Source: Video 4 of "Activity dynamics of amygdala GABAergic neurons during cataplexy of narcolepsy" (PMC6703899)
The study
The authors image calcium in GABAergic neurons of the central amygdala in freely moving mice lacking orexin (a narcolepsy model) and in control mice, across sleep, waking and cataplexy (sudden loss of muscle tone during waking), with coyote urine as predator odor.

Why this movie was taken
It accompanies the bout called EC1, scored by the authors as emotion-induced cataplexy, in narcoleptic male LR02082418 (VGAT-Cre, orexin knockout) after odor exposure. Top left: GCaMP6s signal (brighter when calcium rises), imaged at 10 frames/s through an implanted GRIN lens with a head-mounted microscope; the grey bar (-0.05442 to 0.1456) is presumably ΔF/F, and the small coloured outlines are presumably selected cells. Top right: night-vision camera view of the cage. Bottom: EEG (brain) and EMG (neck muscle) traces; the vertical line is presumably the current time. The caption gives 8x speed. The axis has no printed unit (possibly seconds), and there is no spatial scale bar.

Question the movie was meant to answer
What do behaviour, EEG, EMG and amygdala calcium signals look like around this bout?

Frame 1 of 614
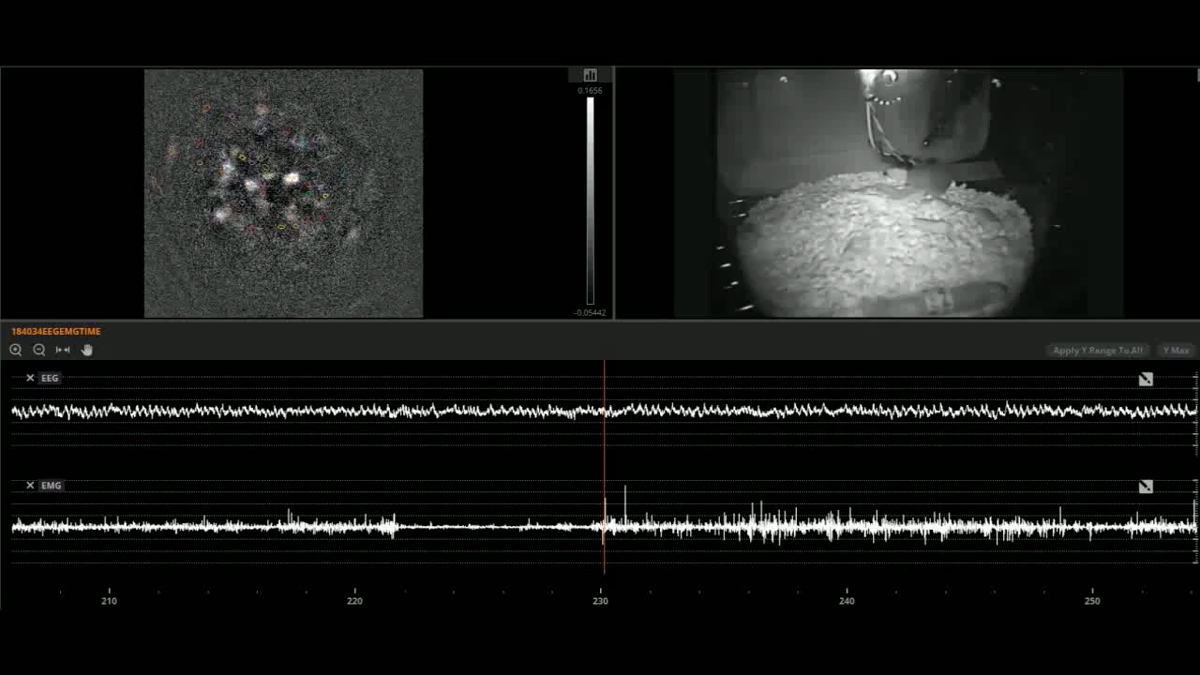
The system is a circuit linking emotion to muscle tone. GABAergic neurons of the central amygdala, here labelled with GCaMP6s through VGAT-Cre, send inhibitory output to targets that include brainstem regions regulating arousal and REM-sleep atonia. In other work, hypothalamic orexin neurons stabilise waking and support motor tone by exciting, among others, monoaminergic cells that hold back atonia. This mouse lacks orexin, so strong emotion can let REM-like paralysis intrude into waking as cataplexy. One proposal is that amygdala GABA neurons help trigger it by inhibiting those tone-supporting regions. The recording asks whether their calcium rises around such a bout after predator odor.

Now the neck muscles are re-engaging: at the time cursor, near 230, a sharp EMG burst ends roughly eight axis units of low activity, and the trace ahead shows sustained, irregular activity. The EEG stays low in amplitude and rhythmic, without large slow waves, arguing against deep NREM sleep. The animal is probably awake and starting to move, though the earlier quiet could be immobility or reduced tone; its posture at the back of the bedding is hard to read. A handful of amygdala neurons already have raised calcium while most outlined cells are dim, so activity is sparse at this moment rather than population-wide.

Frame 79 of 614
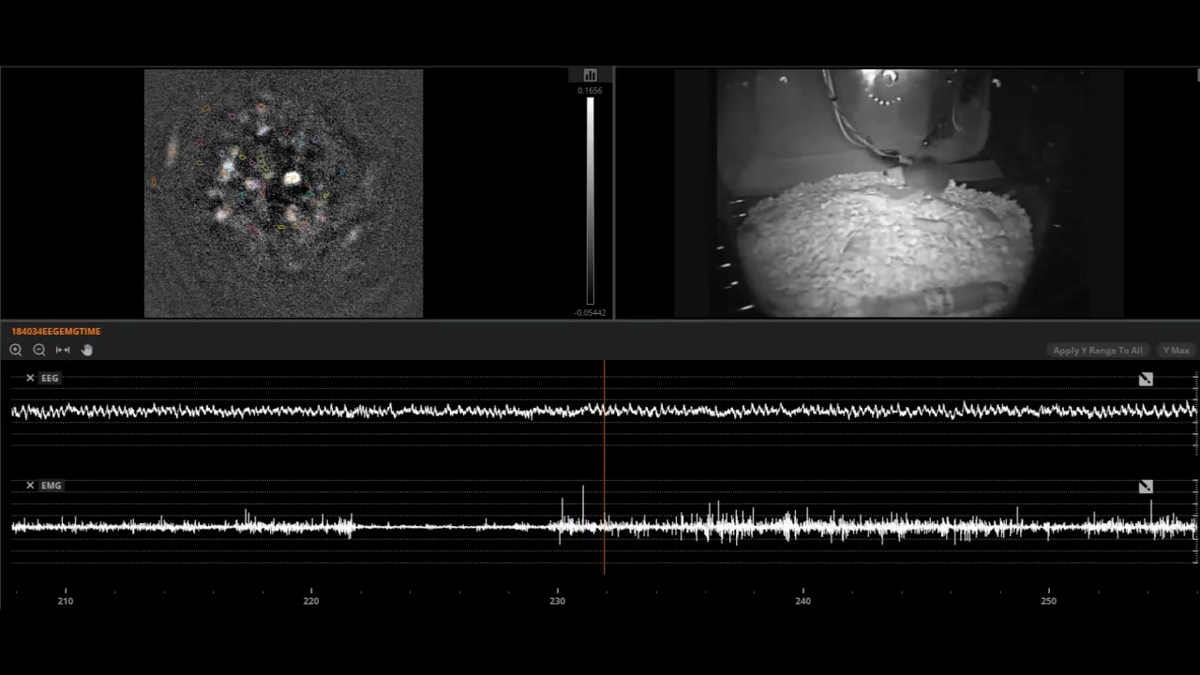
The mouse stays awake and begins to move its head. Neck EMG gives a second brief burst near 231, then settles to modest but clearly present tone at the cursor, about 232. The head-mounted cable swings to a new position at about the same time, so the bursts probably belong to a startle-like or orienting movement. Muscle tone is therefore not lost here, and the EEG keeps its low-amplitude rhythmic pattern.

Amygdala activity changes cell by cell rather than as a surge. A cell above the central neuron, dim at the start, brightens about twofold on the display, while one cluster cell eases slightly. The central neuron was already at the top of the display range in the first image and stays there, so further firing in it could not be seen. GCaMP6s decays over roughly a second or more, so the newly bright cell reports recent firing, probably linked to arousal, odor or movement, which this interval cannot separate. Elongated signals and a faint line also strengthen toward the field edge as the cable moves, so slight brain motion could account for part of the change, though less easily for one compact cell.

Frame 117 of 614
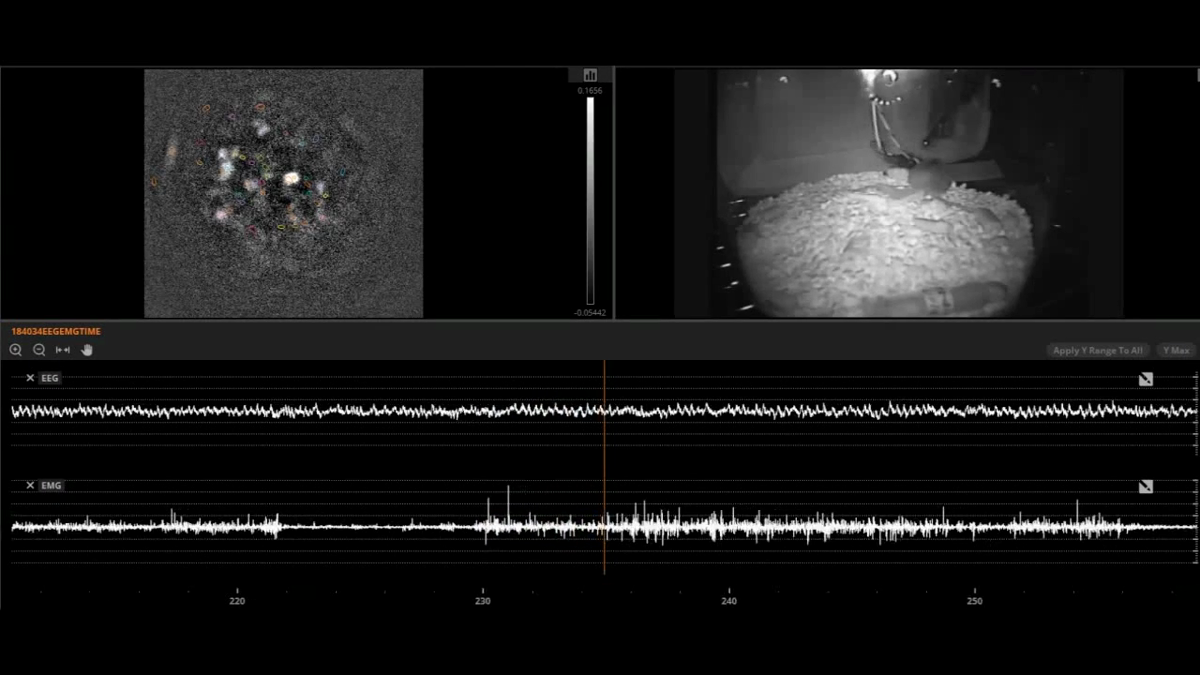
The mouse remains awake and moves from quiet tone into more vigorous neck-muscle activity. EMG stays modest from about 232 to 234, then grows into denser bursts as the cursor nears 235. The cable swings again and a rounded shape, probably the head, becomes clearer beneath it, consistent with renewed head movement. EEG keeps the same low-amplitude rhythm, so this looks like a change in motor output without an obvious change in brain state.

The central amygdala neuron stays at the top of the display range throughout these three axis units. One earlier calcium transient would probably have faded noticeably, so continued firing is likely, although clipping could hide a partial decline. Two other cells take turns: the upper cell peaks near 233 and then dims, and a cell at the top of the cluster brightens about twofold near 234.3. The peripheral streaks fade meanwhile, which weakens brain motion as the explanation for both. The cluster cell becomes active while EMG is still modest, shortly before the denser bursts, but timing alone does not show that it drives movement.

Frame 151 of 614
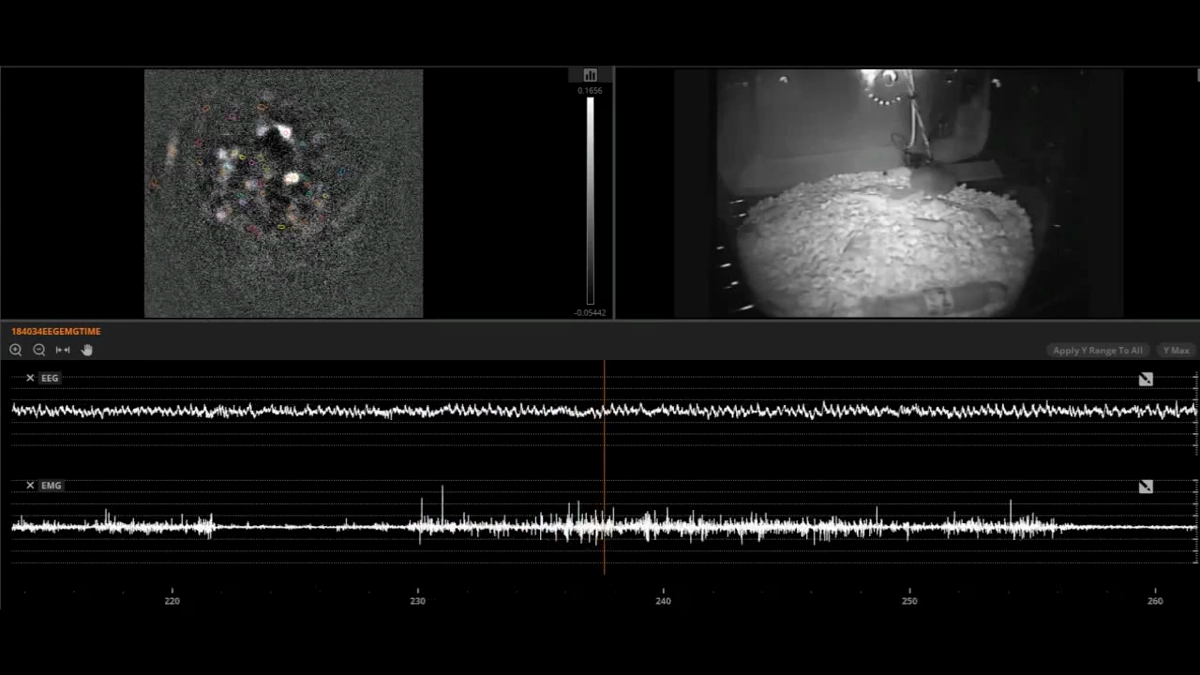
The mouse is now actively awake and moving its head. Neck muscles fire in dense, repeated bursts from about 235 to nearly 238, and the cable swings to a new position near 237. The EEG keeps its low-amplitude rhythm, so strong motor drive still accompanies a waking brain state.

A second strong amygdala signal joins the central neuron, which stays bright throughout. Near 237, a cell beside the previously flickering upper one brightens sharply and remains bright to the cursor, and the cell at the top of the cluster brightens again with it. This follows the onset of stronger EMG but coincides with the cable swing, so it could report firing linked to movement, orienting or arousal. Faint arcs at the field edge allow for some brain motion. The dark patch that opens beside the cell deepens as the cell brightens, as a filtering or background-subtraction halo would, so it is weak evidence for displacement. Several neighbours stay moderate or dim, so this is not a population-wide surge.

The EMG trace ahead flattens after about 256, a candidate for lost tone, but the mouse has not reached it yet.

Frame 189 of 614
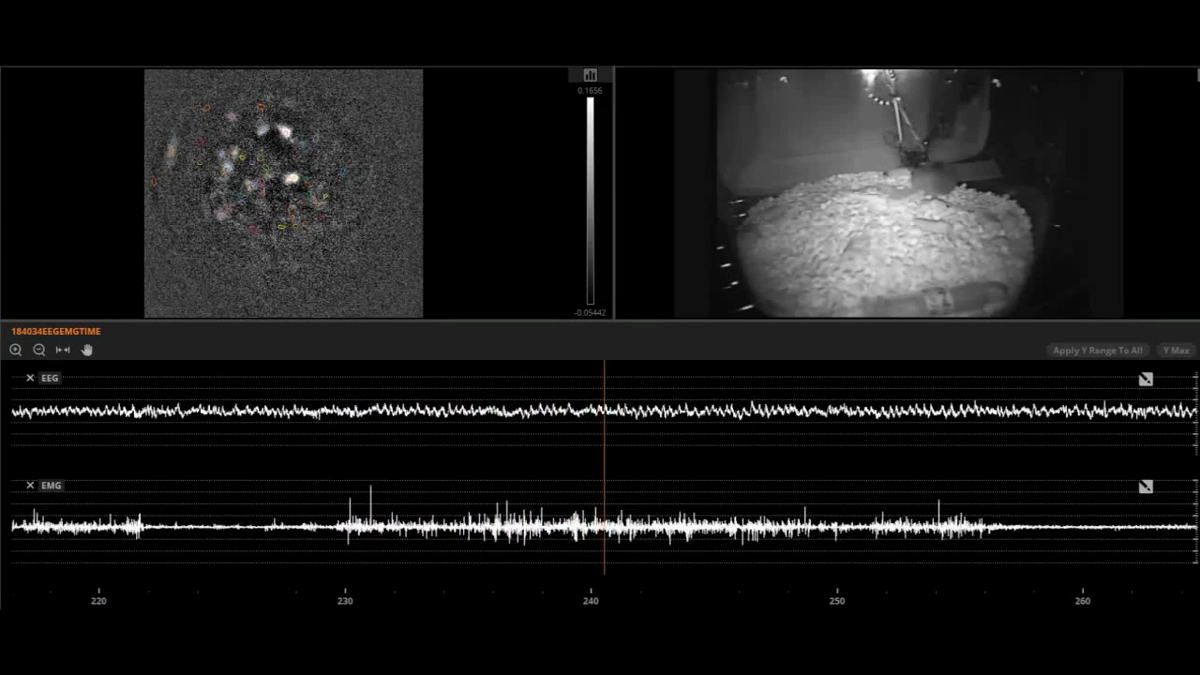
The mouse stays awake with strong neck-muscle drive, so cataplexy has not begun. EMG remains dense from about 238 to 240.5 and swells in a compact burst just after 239. The head-mounted cable swings to one side and back around that time, consistent with another head or orienting movement. The EEG rhythm shows no obvious change.

The amygdala keeps the same two dominant neurons active instead of recruiting a wider population. The central neuron and the upper cell that brightened near 237 both stay bright through the cable swing, while several neighbours stay moderate or dim. The arcs at the field edge fade, yet the upper cell holds its brightness until about 240. That makes brain motion a weaker explanation for its signal and continued firing more likely. Such persistence could reflect sustained arousal or odor-related drive, but ongoing movement fits equally well, and neither cell visibly tracks the brief EMG burst. Near 240 a small cell toward the upper edge of the field begins to brighten modestly.

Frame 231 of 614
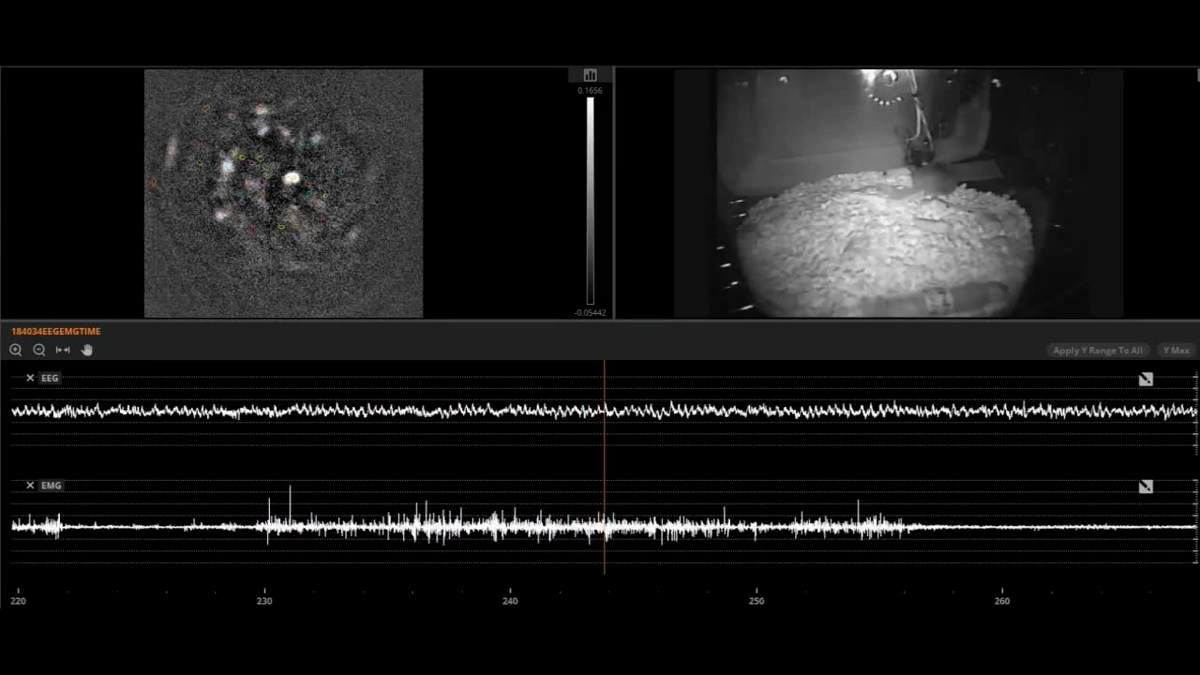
The mouse remains awake with active neck muscles while its amygdala activity shifts from one set of cells to another. EMG stays dense from about 240.5 to nearly 244, the cable swings to a more upright position by the end, and the EEG keeps its rhythm, so muscle tone is still maintained.

The two dominant neurons now separate. The upper cell fades steadily through the whole interval and has lost roughly half of its signal by 244. Such a slow decline suggests that its firing tapers off, not that it stops at once. The central neuron stays bright, so it probably keeps firing. Because EMG stays strong as the upper cell dims, its activity does not simply follow overall muscle drive; a link to a particular movement or orienting response remains possible.

Other cells become active in turn. A small neuron near the upper edge peaks around 241.5 and fades, a neuron in the cluster on the other side of the central cell grows brighter, and a few upper cells become visible near 243 to 244. Those late changes coincide with the cable shift and faint edge arcs, so brain motion may contribute.

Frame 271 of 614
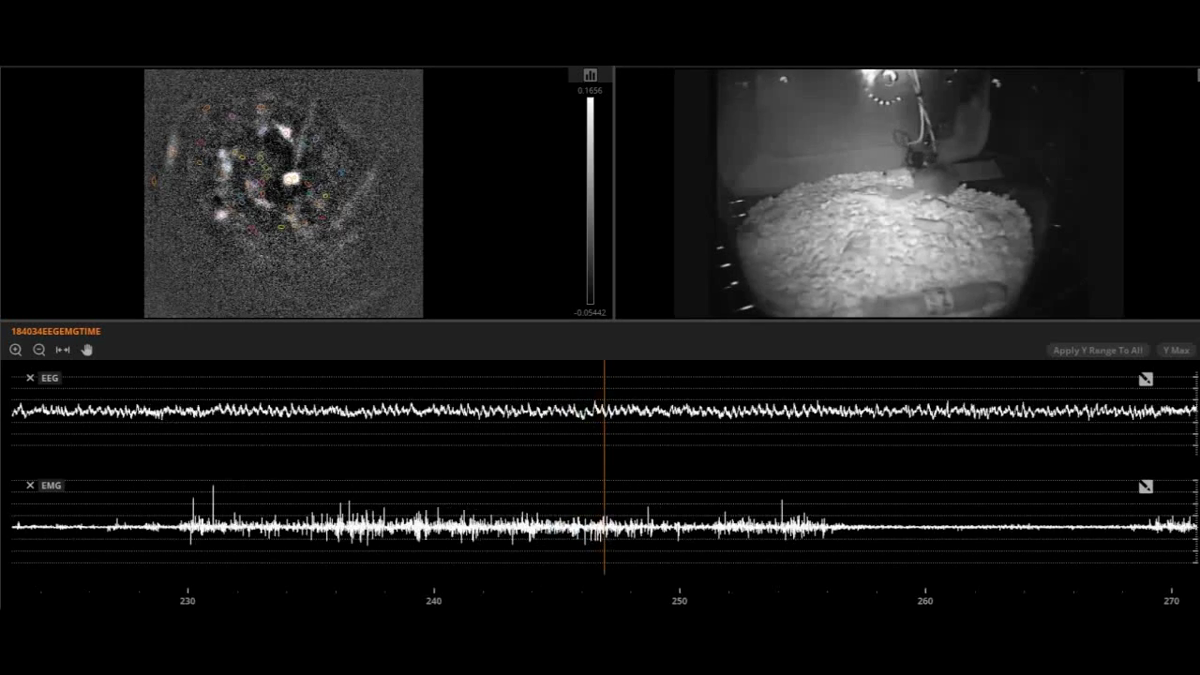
The mouse is still awake with its neck muscles driven, so the transition to cataplexy has not begun. EMG stays irregular and strong from about 244 to 247, with larger spikes after about 246, and the EEG rhythm is unchanged.

The central neuron stays bright throughout and probably keeps firing, while the cluster neuron that had brightened dims slightly at first. Near 246.4 the upper cell that brightened near 237 becomes bright again, nearly doubling on the display, and the cell at the top of the cluster brightens with it, as it also did near 237. The repeated pairing suggests shared drive, perhaps with a head movement or orienting response. A thin line and an arc appear across the field at the same moment, however, so brain displacement probably contributes to the sudden onset. The dark patches beside the bright cells deepen as those cells brighten and add little evidence for displacement.

The trace ahead now brackets the candidate loss of tone: EMG is low or nearly flat from about 256 to 268, then returns.

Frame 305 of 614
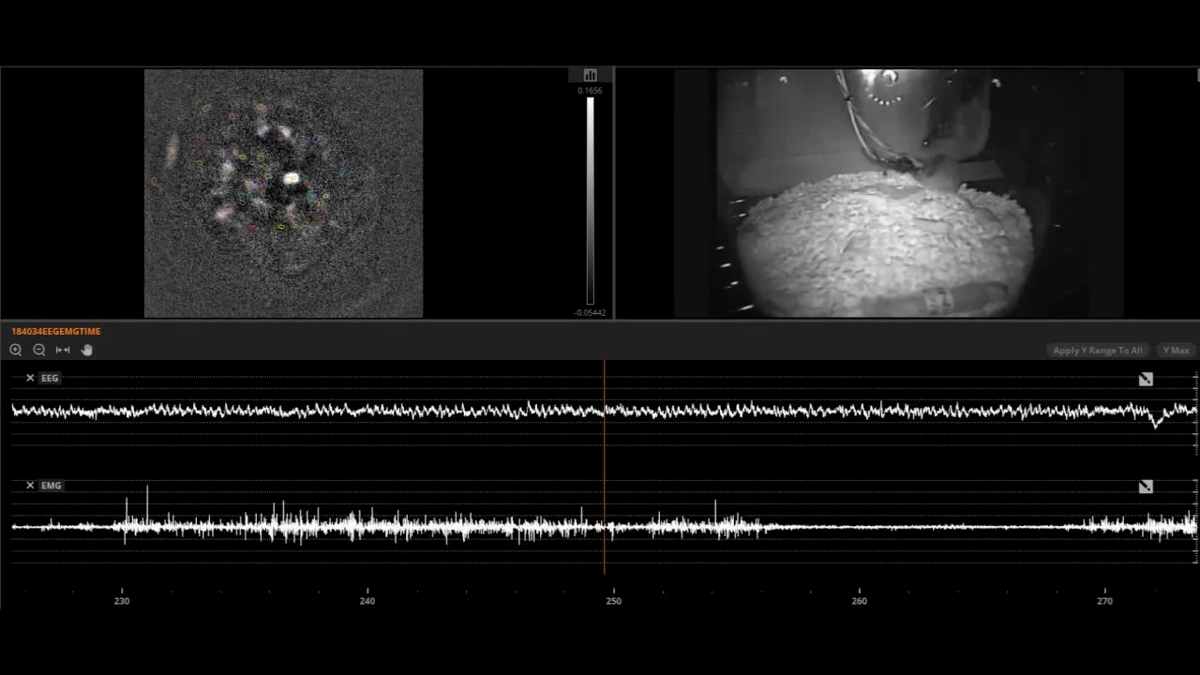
The neck muscles ease, though the mouse has not reached the longer candidate loss of tone. EMG stays strong until a spike near 248.7, then falls to low, patchy activity by the cursor at about 249.6, still clearly above the flat stretch seen ahead. The EEG rhythm does not change, and the trace ahead shows stronger tone returning near 251. The head-mounted cable bows and its lower end shifts to one side during the decline, so the animal probably repositions or lowers its head and then holds still. A short dip in tone before cataplexy is possible, but this lull alone cannot show it.

Amygdala activity narrows after a brief recruitment. A neuron just below the central one brightens near 247.2, while muscle drive is still strong, and has largely faded by 249.5. The upper cell stays bright until about 248.6 and then begins to dim, consistent with calcium clearing as firing falls. The thin line seen at its onset disappears well before that, so the cell's persistence points to real firing. The central neuron stays bright into the lull, so its activity does not require strong neck-muscle drive.

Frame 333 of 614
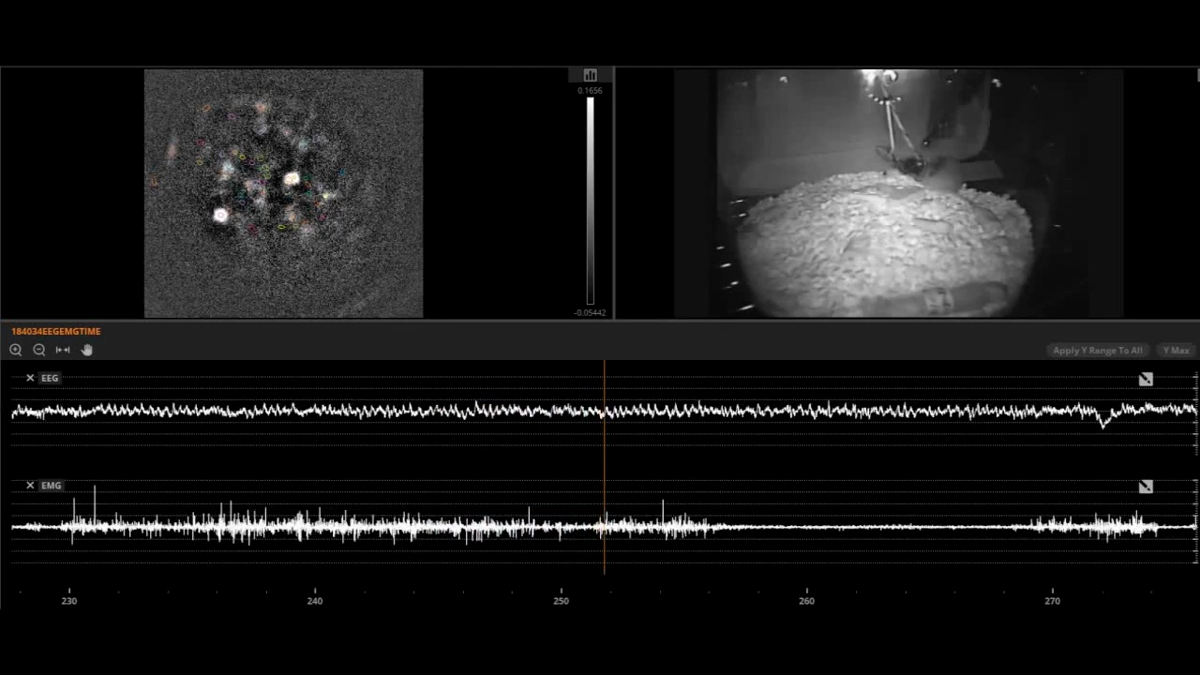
The mouse ends its brief pause and re-engages its neck muscles, so the lull was a short dip in tone and not the start of the longer candidate loss. EMG stays low from about 249 until roughly 251.4, then returns at modest amplitude, and the cable swings upright near 251, consistent with the head being repositioned. The EEG rhythm does not change.

The amygdala recruits a second strong neuron as this pause ends. A cell at the lower edge of the cluster, only moderately active during the lull, brightens sharply near 251.2 and stays bright to the cursor, while a smaller cell beyond the central neuron also becomes clearer. The onset coincides with the cable swing, so firing linked to orienting or movement is plausible and brain displacement may contribute. Its compact shape and sustained brightness still favour real firing. The central neuron stays bright through both lull and recovery, further separating its activity from muscle tone.

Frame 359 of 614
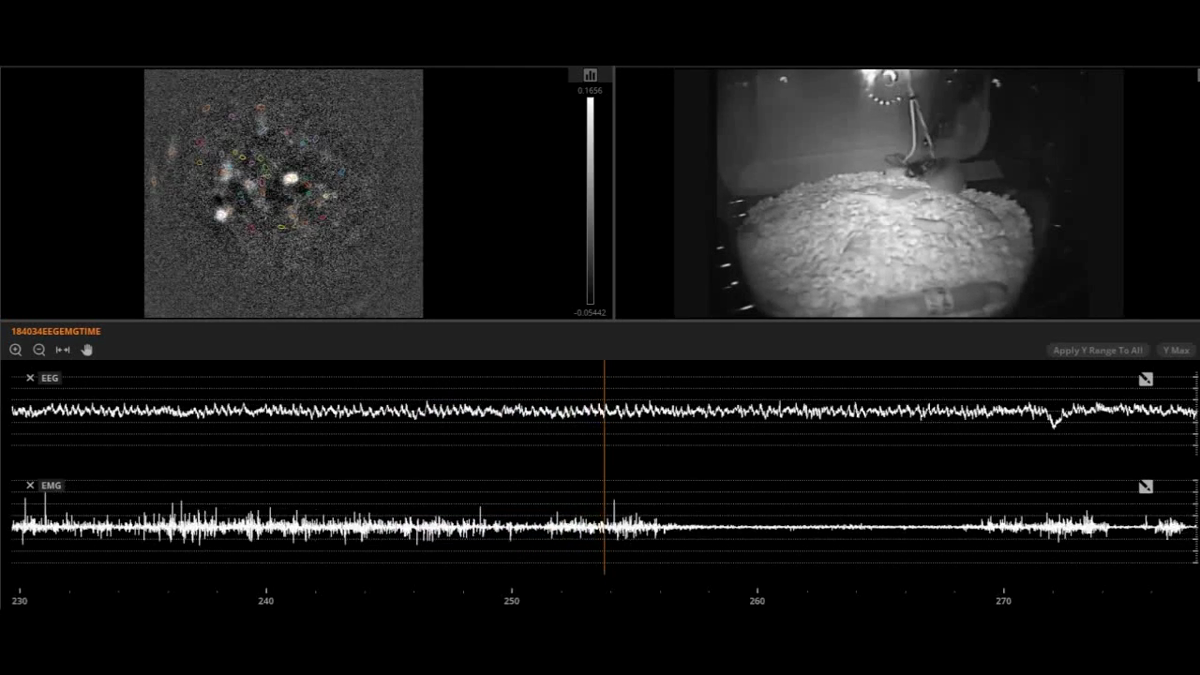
The mouse is still awake and keeps modest neck-muscle tone from about 251.8 to 253.8, so the longer candidate loss, now roughly two axis units ahead, has not begun. The lower end of the cable eases to one side, which suggests a small head shift, and the EEG keeps its low-amplitude rhythm.

The amygdala ensemble recruited at the end of the pause is now relaxing. The neuron at the cluster's lower edge shrinks slightly but stays near the top of the display range, while the small cell beyond the central neuron and several upper cells fade further. Their gradual decline fits calcium clearing after a burst of firing around the head movement; faint structure at the field edge fades too, so some recovery from brain displacement may contribute. The central neuron stays bright, so its firing probably continues. The population is therefore becoming quieter, not surging, shortly before tone is lost, which gives no sign yet of a broad amygdala trigger.

